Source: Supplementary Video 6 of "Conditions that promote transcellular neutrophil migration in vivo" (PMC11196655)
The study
The authors use 3D intravital confocal microscopy to follow neutrophils leaving inflamed venules of the mouse cremaster muscle and omentum. They compare mice with normal VE-cadherin and mice in which it is replaced by a VE-cadherin-α-catenin fusion, and score whether neutrophils cross between endothelial cells (paracellular) or through the endothelial cell body (transcellular).

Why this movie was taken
It is a zoom-in on a short vessel segment, cut from a larger intravital movie, to show one transmigration event closely. Imaging is 3 hours after IL-1β stimulation. Red is injected anti-CD31 (PECAM-1) antibody marking endothelial junctions; green is neutrophils labelled by LysM-EGFP. The white arrowhead marks the event. Single panel, about 3 min of imaging, 24 s between images; the printed clock runs from 0:05:23 to 0:08:28. Scale bar 20 µm. The tissue and genotype of this clip are not stated.

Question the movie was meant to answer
At the arrowhead, where does the neutrophil cross the endothelium relative to the red junctions, and what do the junctions do meanwhile?

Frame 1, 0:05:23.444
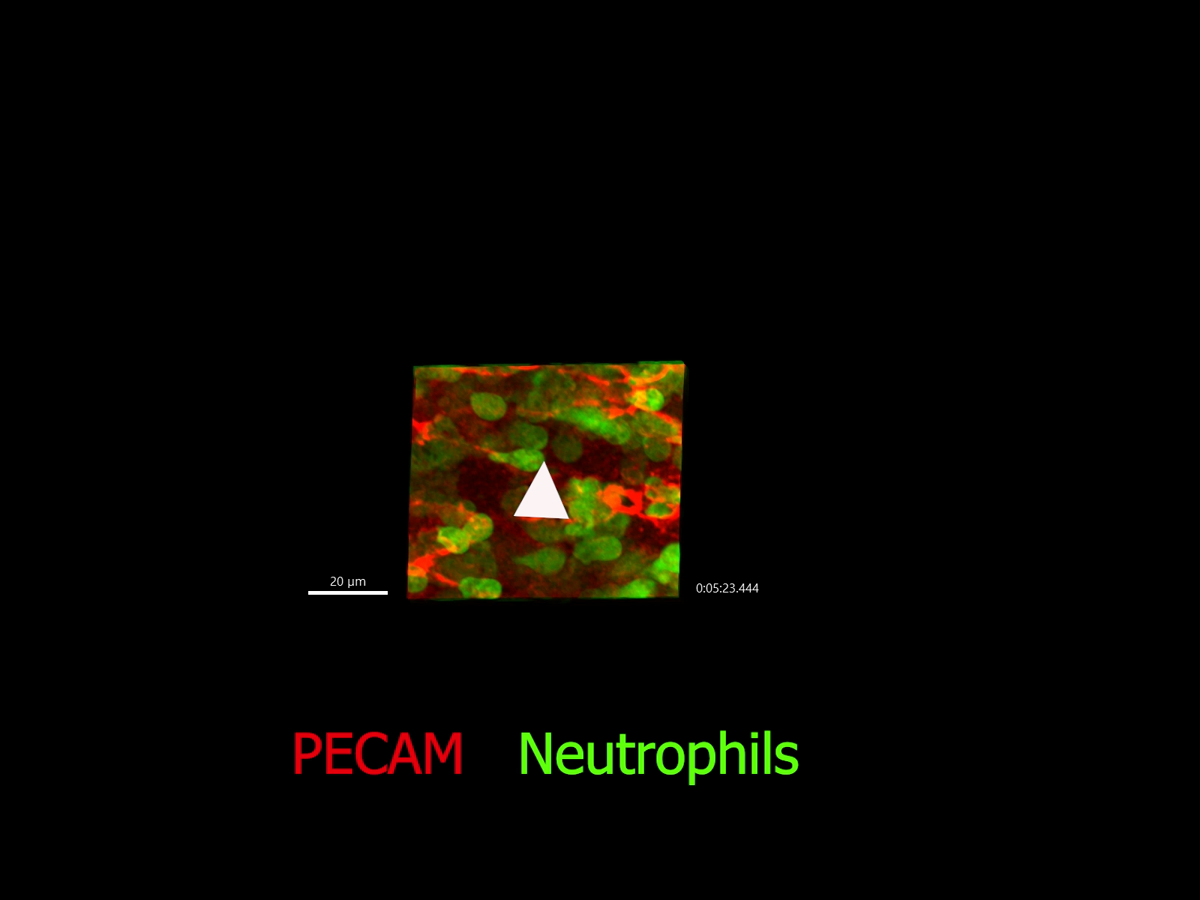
This is an inflamed venule, where endothelial cells joined edge to edge form the barrier that neutrophils must cross to reach the tissue. PECAM-1 is densest at the endothelial borders and outlines the junctions, with a fainter haze over each cell's surface, while LysM-EGFP fills the neutrophils. In other work, IL-1β makes endothelium display selectins, ICAM-1 and chemokines, so neutrophils roll, arrest through β2 integrins, crawl and then cross. Most squeeze between cells, where VE-cadherin contacts must loosen locally; a minority pass through the cell body. Fusing VE-cadherin to α-catenin locks those contacts to actin and strongly impairs extravasation in several tissues (PMC8729784), which is why the study asks whether the route changes, though this clip's genotype is not given.

Three hours into stimulation, recruitment is well under way: neutrophils crowd the segment, some rounded, others pear-shaped or elongated, as expected of polarised, crawling cells. Two lie at the arrowhead tip. One has a broad body and a narrow end that meets a thin PECAM-1 strand, so it may be probing a junction. The other, dimmer and rounder, lies just beyond the tip over the face of an endothelial cell, between two junction lines, where the PECAM-1 haze is still continuous. Farther along the vessel, thick PECAM-1 encircles a small gap about 3 µm long with little neutrophil signal in it. This could be an opened junction, but no passage has been seen at either place.

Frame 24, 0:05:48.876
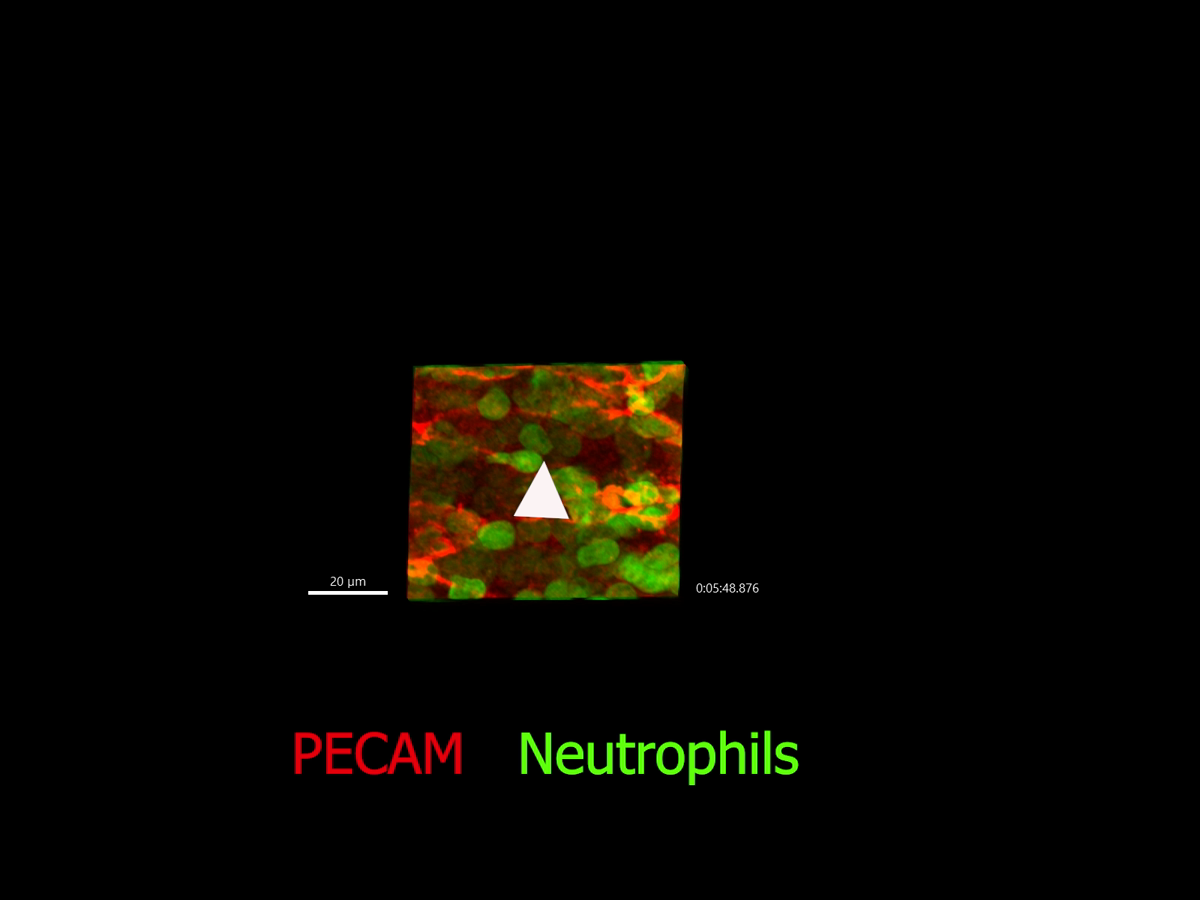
The dimmer neutrophil just beyond the arrowhead tip now points its narrow end at the face of the endothelial cell beneath it, away from any bright junction, so it may be probing the cell body. The PECAM-1 haze at that end shows a spot of dimming less than 1 µm wide, which could be the endothelium thinning under a protrusion or simply noise. No opening can be claimed yet.

The brighter elongated neutrophil at the tip stays in place, with its narrow end still on the PECAM-1 strand and a slimmer neck behind it. It could be pushing into the junction or trailing a uropod as it crawls; the strand shows no gap. Elsewhere, another elongated neutrophil along the wall and a pear-shaped one have gone from their places, and others have gathered nearby. Within one imaging interval, I cannot tell crawling from detachment or replacement.

At the thick PECAM-1 ring, a neutrophil now overlaps one side and part of the centre. The gap in PECAM-1 itself is unchanged at about 3 µm, so the cell has probably moved over or into that site without widening it, though cells at different depths would also overlap in projection.

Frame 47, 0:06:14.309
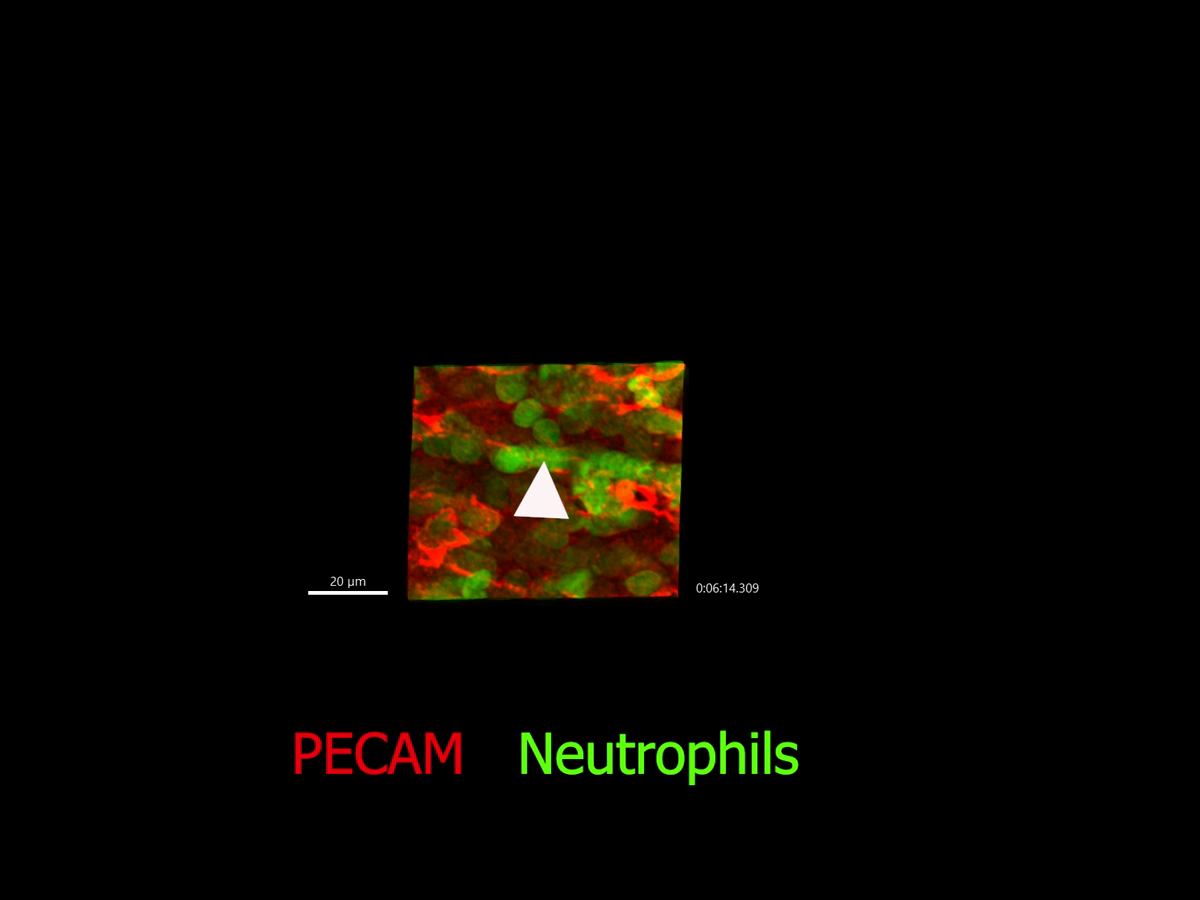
An opening has appeared in the body of the endothelial cell just beyond the arrowhead tip, and a neutrophil fills it, as at the start of transcellular crossing. The PECAM-1 haze is lost from a roughly triangular spot about 2 µm across, which lies under the near edge of the rounded neutrophil that was already there, and neutrophil signal is present inside the spot. Neighbouring neutrophils of similar brightness do not remove the haze, so this is unlikely to be mere masking. The bright junctions lie about 7–8 µm away on either side. A thin, curved PECAM-1 line does edge the spot; it is probably endothelial membrane pushed up around the cell, though a faint junction cannot be ruled out. In culture, endothelial pores likewise start to form when a neutrophil first breaches the cell (PMC4737874).

A band of bright neutrophil signal now spans the tip, where the elongated neutrophil met the PECAM-1 strand. That cell may have crawled or another may have arrived; its scalloped edge suggests movement while the volume was being recorded. It lies beside the opening, not in it.

At the thick PECAM-1 ring, the overlapping neutrophil has cleared and the gap is open again at about 3 µm. The whole wall has shifted by nearly 4 µm while luminal or wall-associated neighbours were replaced, so traffic remains brisk.

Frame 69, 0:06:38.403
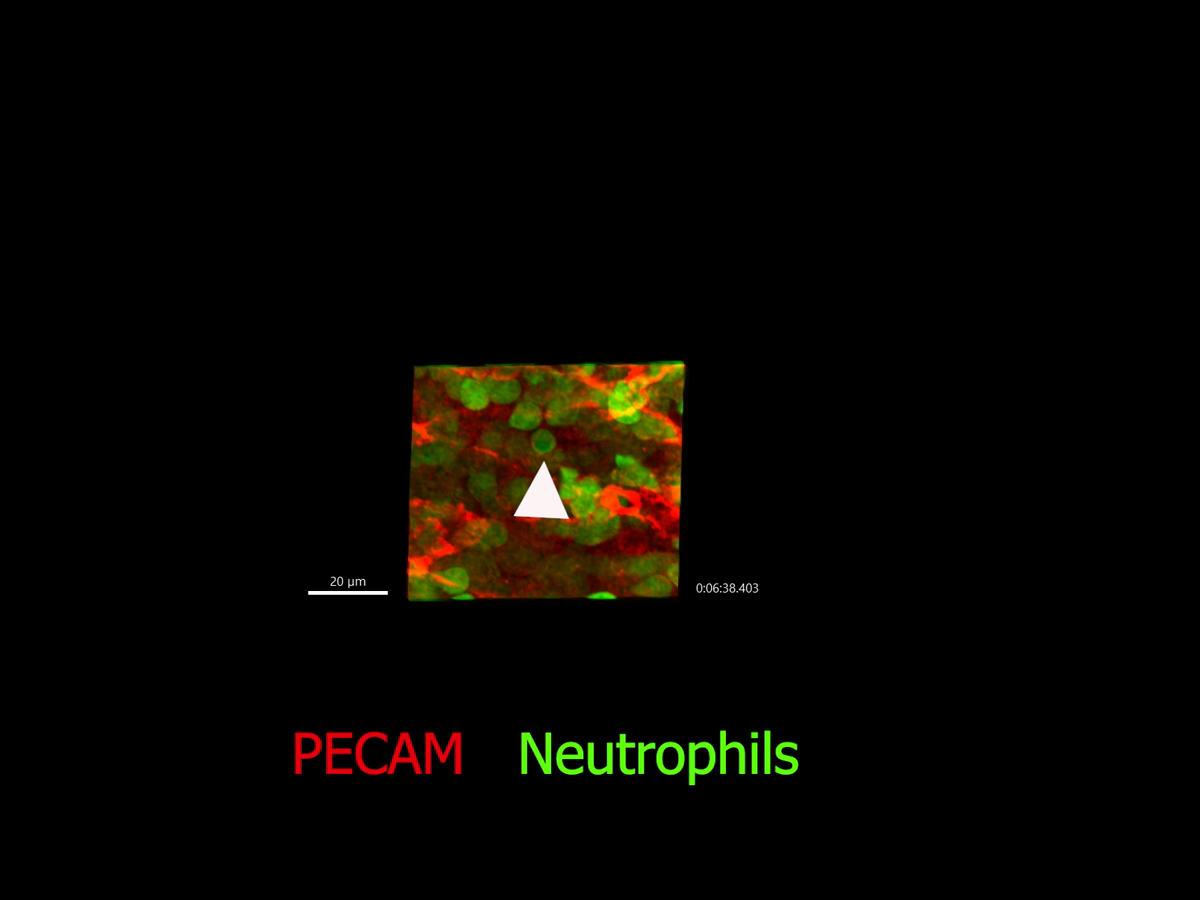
A neutrophil is now lodged in a clear pore through the endothelial cell body just beyond the arrowhead tip. The opening has grown within one imaging interval to about 4 by 2.5 µm, and the PECAM-1 haze inside has fallen to about a fifth of its surroundings. The rounded neutrophil sits over it: its body is about 6 µm wide, wider than the hole, and its core fills the hole with signal free of PECAM-1. That fits a cell squeezing through a tight passage with part of its body still outside it, although depth is not shown. The bright junctions on either side are about 7–8 µm away and unbroken, so this is a transcellular pore and not a parted junction. In culture, pores are usually widest about 1 min after crossing begins (PMC4737874).

The bright neutrophil band that spanned the tip has left, and the PECAM-1 strand it overlapped remains after nearly 4 µm of tissue drift. That cell probably crawled away or detached; it left no opening in the strand.

At the thick PECAM-1 ring, neutrophil signal now occupies the gap beside the neutrophil cluster that has stayed. A protrusion may be entering there, but overlap in depth remains possible.

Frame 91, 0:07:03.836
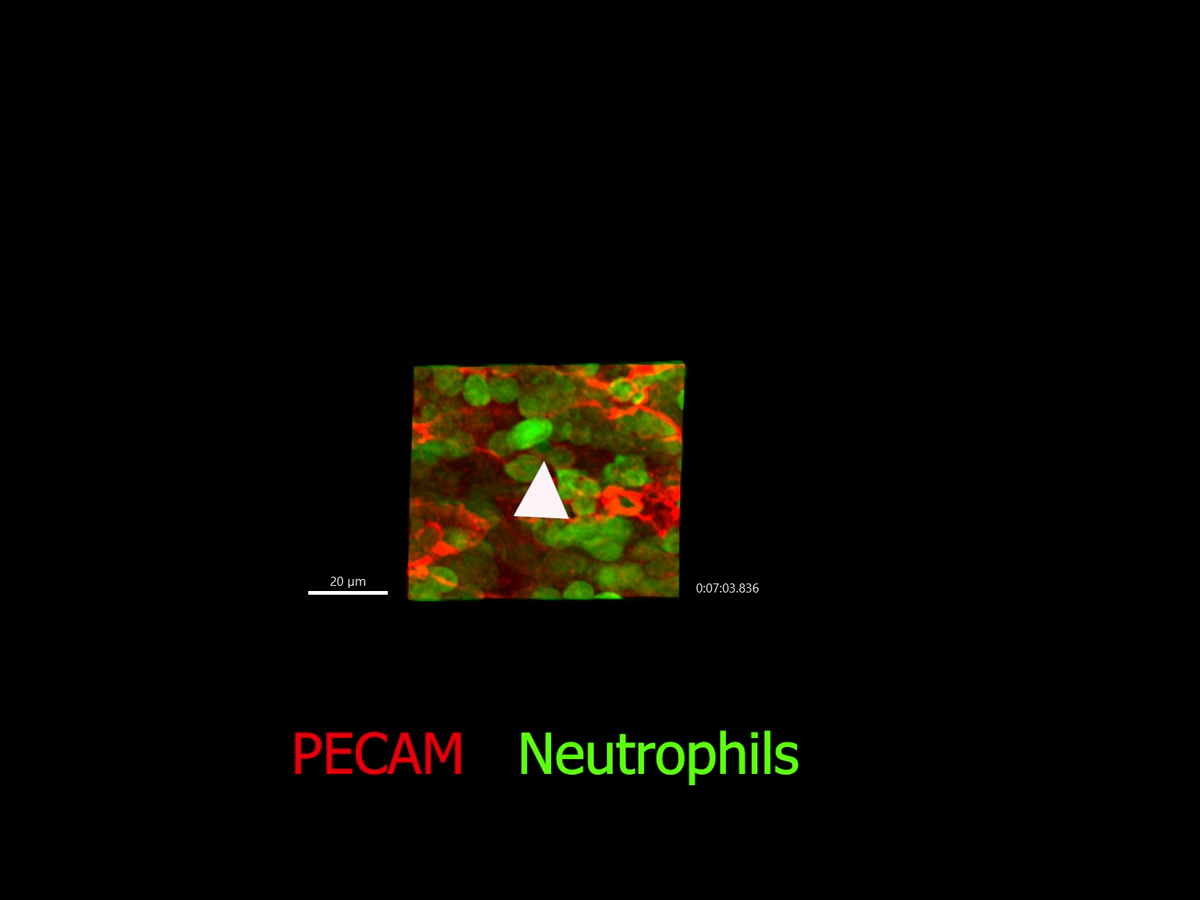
The transcellular pore is still open and still plugged by a neutrophil, so crossing appears to be in progress. The hole in the PECAM-1 haze stays in the same place relative to the wall, at about 3.4 by 2.5 µm, with neutrophil signal inside it. Close contact between the neutrophil and the pore's edge is thought to limit plasma leak in other work.

Beside the pore, a dim, oval neutrophil about 7 µm long has appeared, outlined by a faint PECAM-1 rim. It is probably the crossing cell's body emerging on the other side of the endothelium, because it adjoins the pore just as the rounded body seen there before can no longer be recognised. It could also be a separate neutrophil, and the rim could be endothelial membrane or the neutrophil's own PECAM-1. A much brighter oval neutrophil about 10 µm long overlaps the pore's edge on the opposite side; whether it is joined to the plug or only passing cannot be told. The nearest bright junctions remain unbroken, more than 7 µm from the pore's centre.

The thick PECAM-1 ring stays open with neutrophil signal in its gap and shows no clear passage. Nearby, more neutrophils have gathered into an elongated cluster, so recruitment continues.

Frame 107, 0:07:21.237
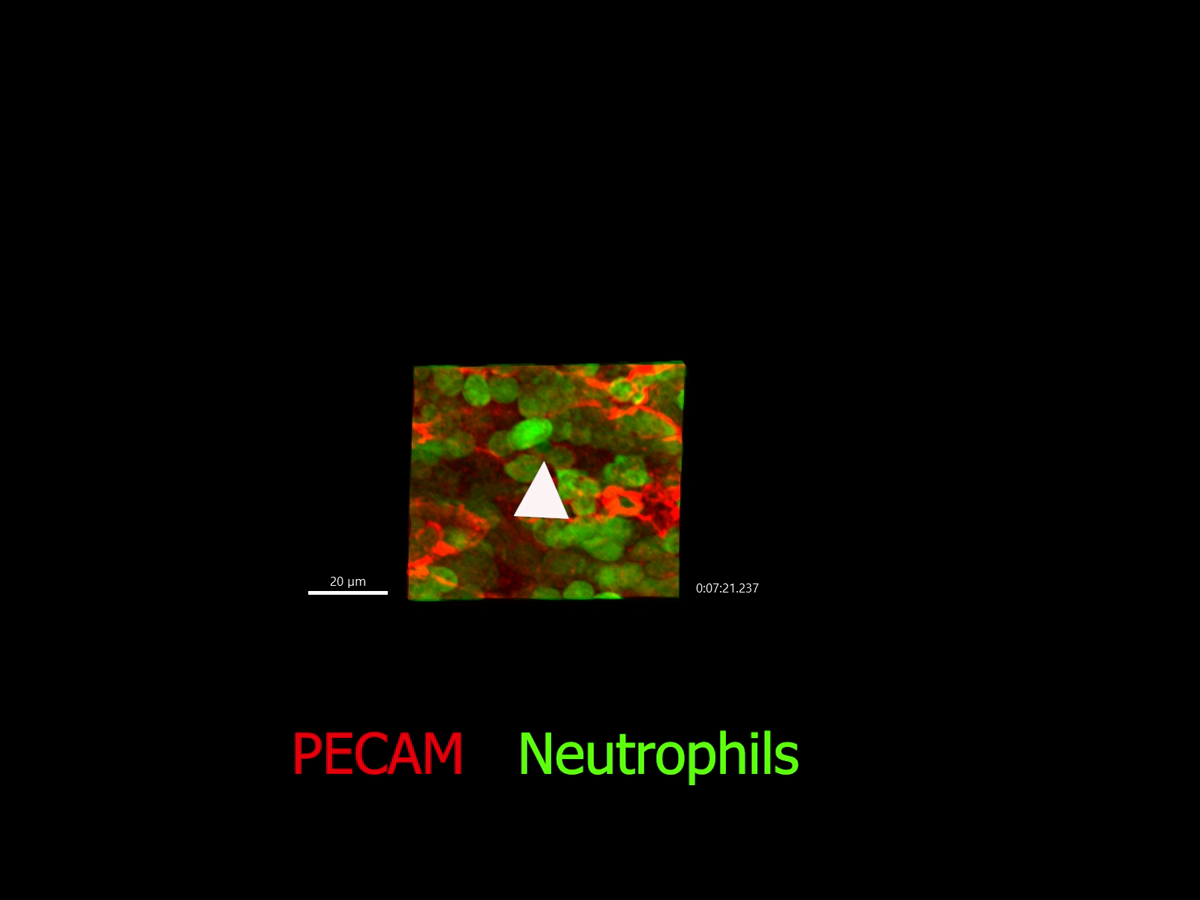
Nothing measurable happened to the neutrophils or the endothelium here: every cell outline and PECAM-1 strand is unchanged. The 17 s on the clock fall within one 24 s imaging interval, so this is most likely the same recorded volume still on display.

The stillness of the plugged pore therefore does not show that the neutrophil has paused in it, nor does the constant gap in the thick PECAM-1 ring show that it is stable. What does count is that the pore was already present in two earlier recorded volumes at the same place in the endothelial cell, which a neutrophil passing above it would not produce. The next volume should show whether the bright oval neutrophil belongs to the crossing cell and whether the pore closes.

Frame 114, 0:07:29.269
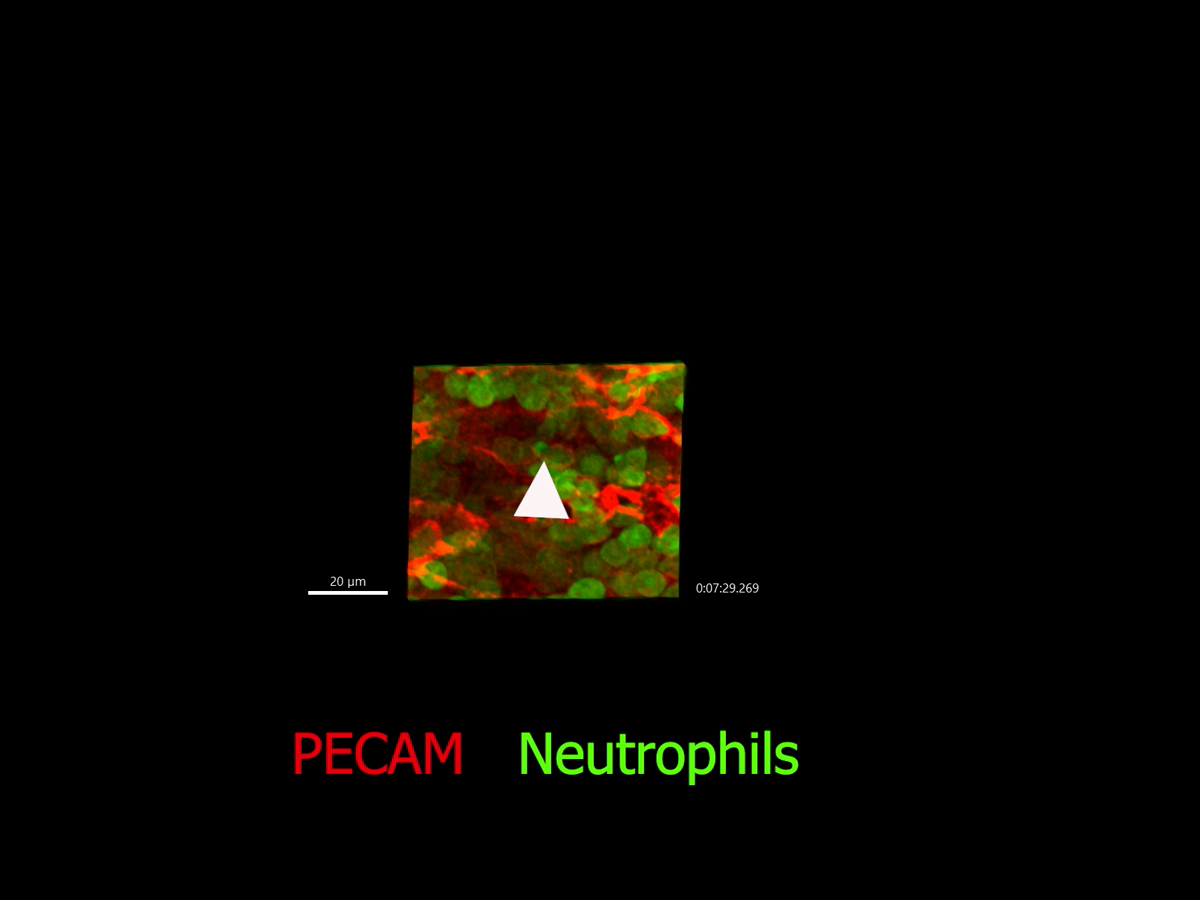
The pore through the endothelial cell body is closing around the last part of a crossing neutrophil. The hole in the PECAM-1 haze has shrunk to about 2 µm, and a compact neutrophil profile about 3 µm wide fills it. Beside it, the dim oval neutrophil with its PECAM-1 rim is now plainer, and the rim reaches round toward the pore. The simplest reading is that most of the cell is already through and the plug is its trailing part, though a projected view does not show the connection or the direction. In cultured endothelium, a contractile actin ring driven by RhoA closes the pore behind the neutrophil (PMC4737874); no actin label reports that here.

The bright oval neutrophil has gone within one imaging interval while the plug remains, so it was probably passing over. The bright junctions on either side stay continuous, about 7–8 µm from the pore's centre, so they took no visible part in the crossing.

The thick PECAM-1 ring has lost most neutrophil signal from its gap, which has lengthened to about 4.5 µm, suggesting junctional remodelling or tissue motion. The elongated cluster has given way to separate rounded cells.

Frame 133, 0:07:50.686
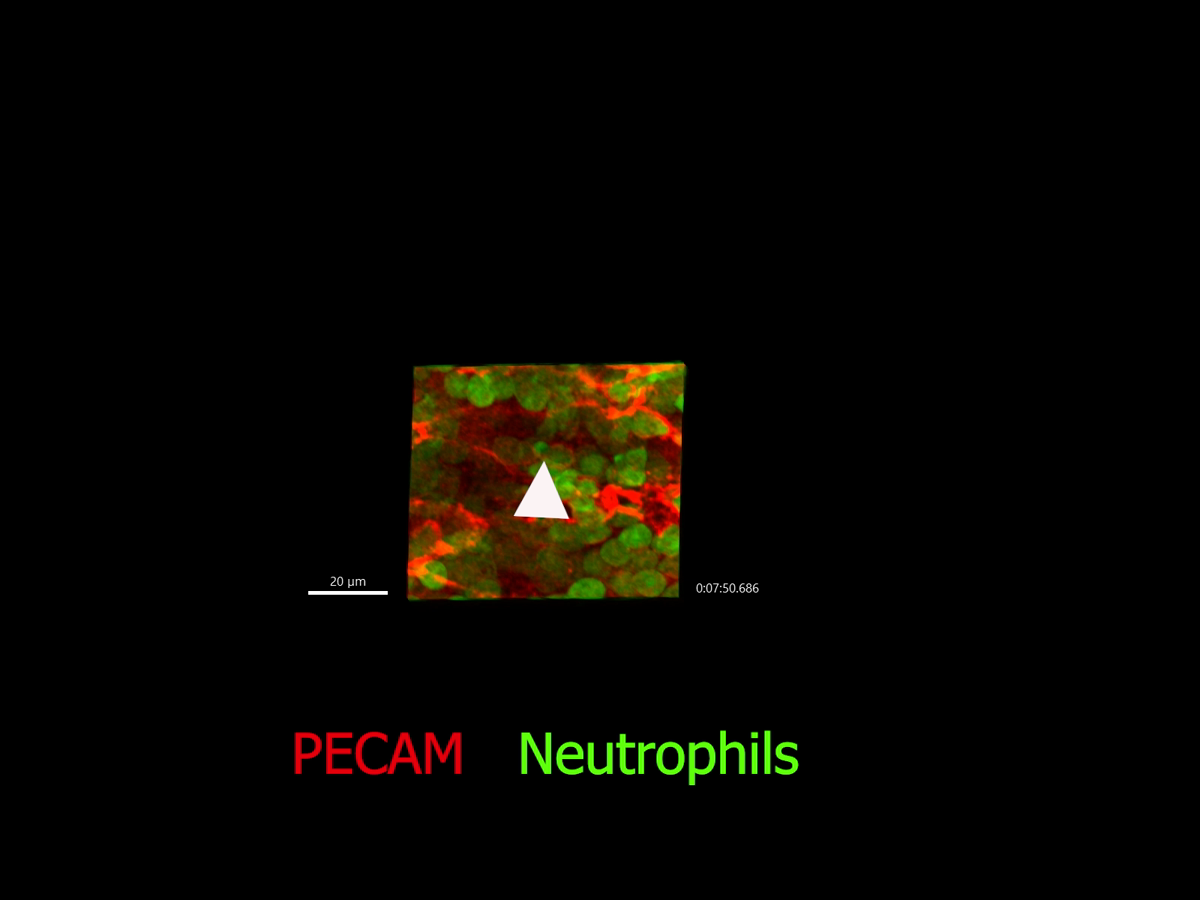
Neither the neutrophils nor the endothelium can be shown to have changed here. Every neutrophil outline and PECAM-1 strand is the same throughout, and the 21 s on the clock fit inside one 24 s imaging interval, so this is almost certainly the same recorded volume. The small neutrophil plug therefore cannot be said to have stalled in its pore, and the slit in the thick PECAM-1 ring cannot be called stable.

The pore has now been present in four successive volumes, over about 75 s from first to last recording, always at the same place between two junctions. If this is the end of a transcellular crossing, the next volume should show the plug gone and the PECAM-1 surface restored.

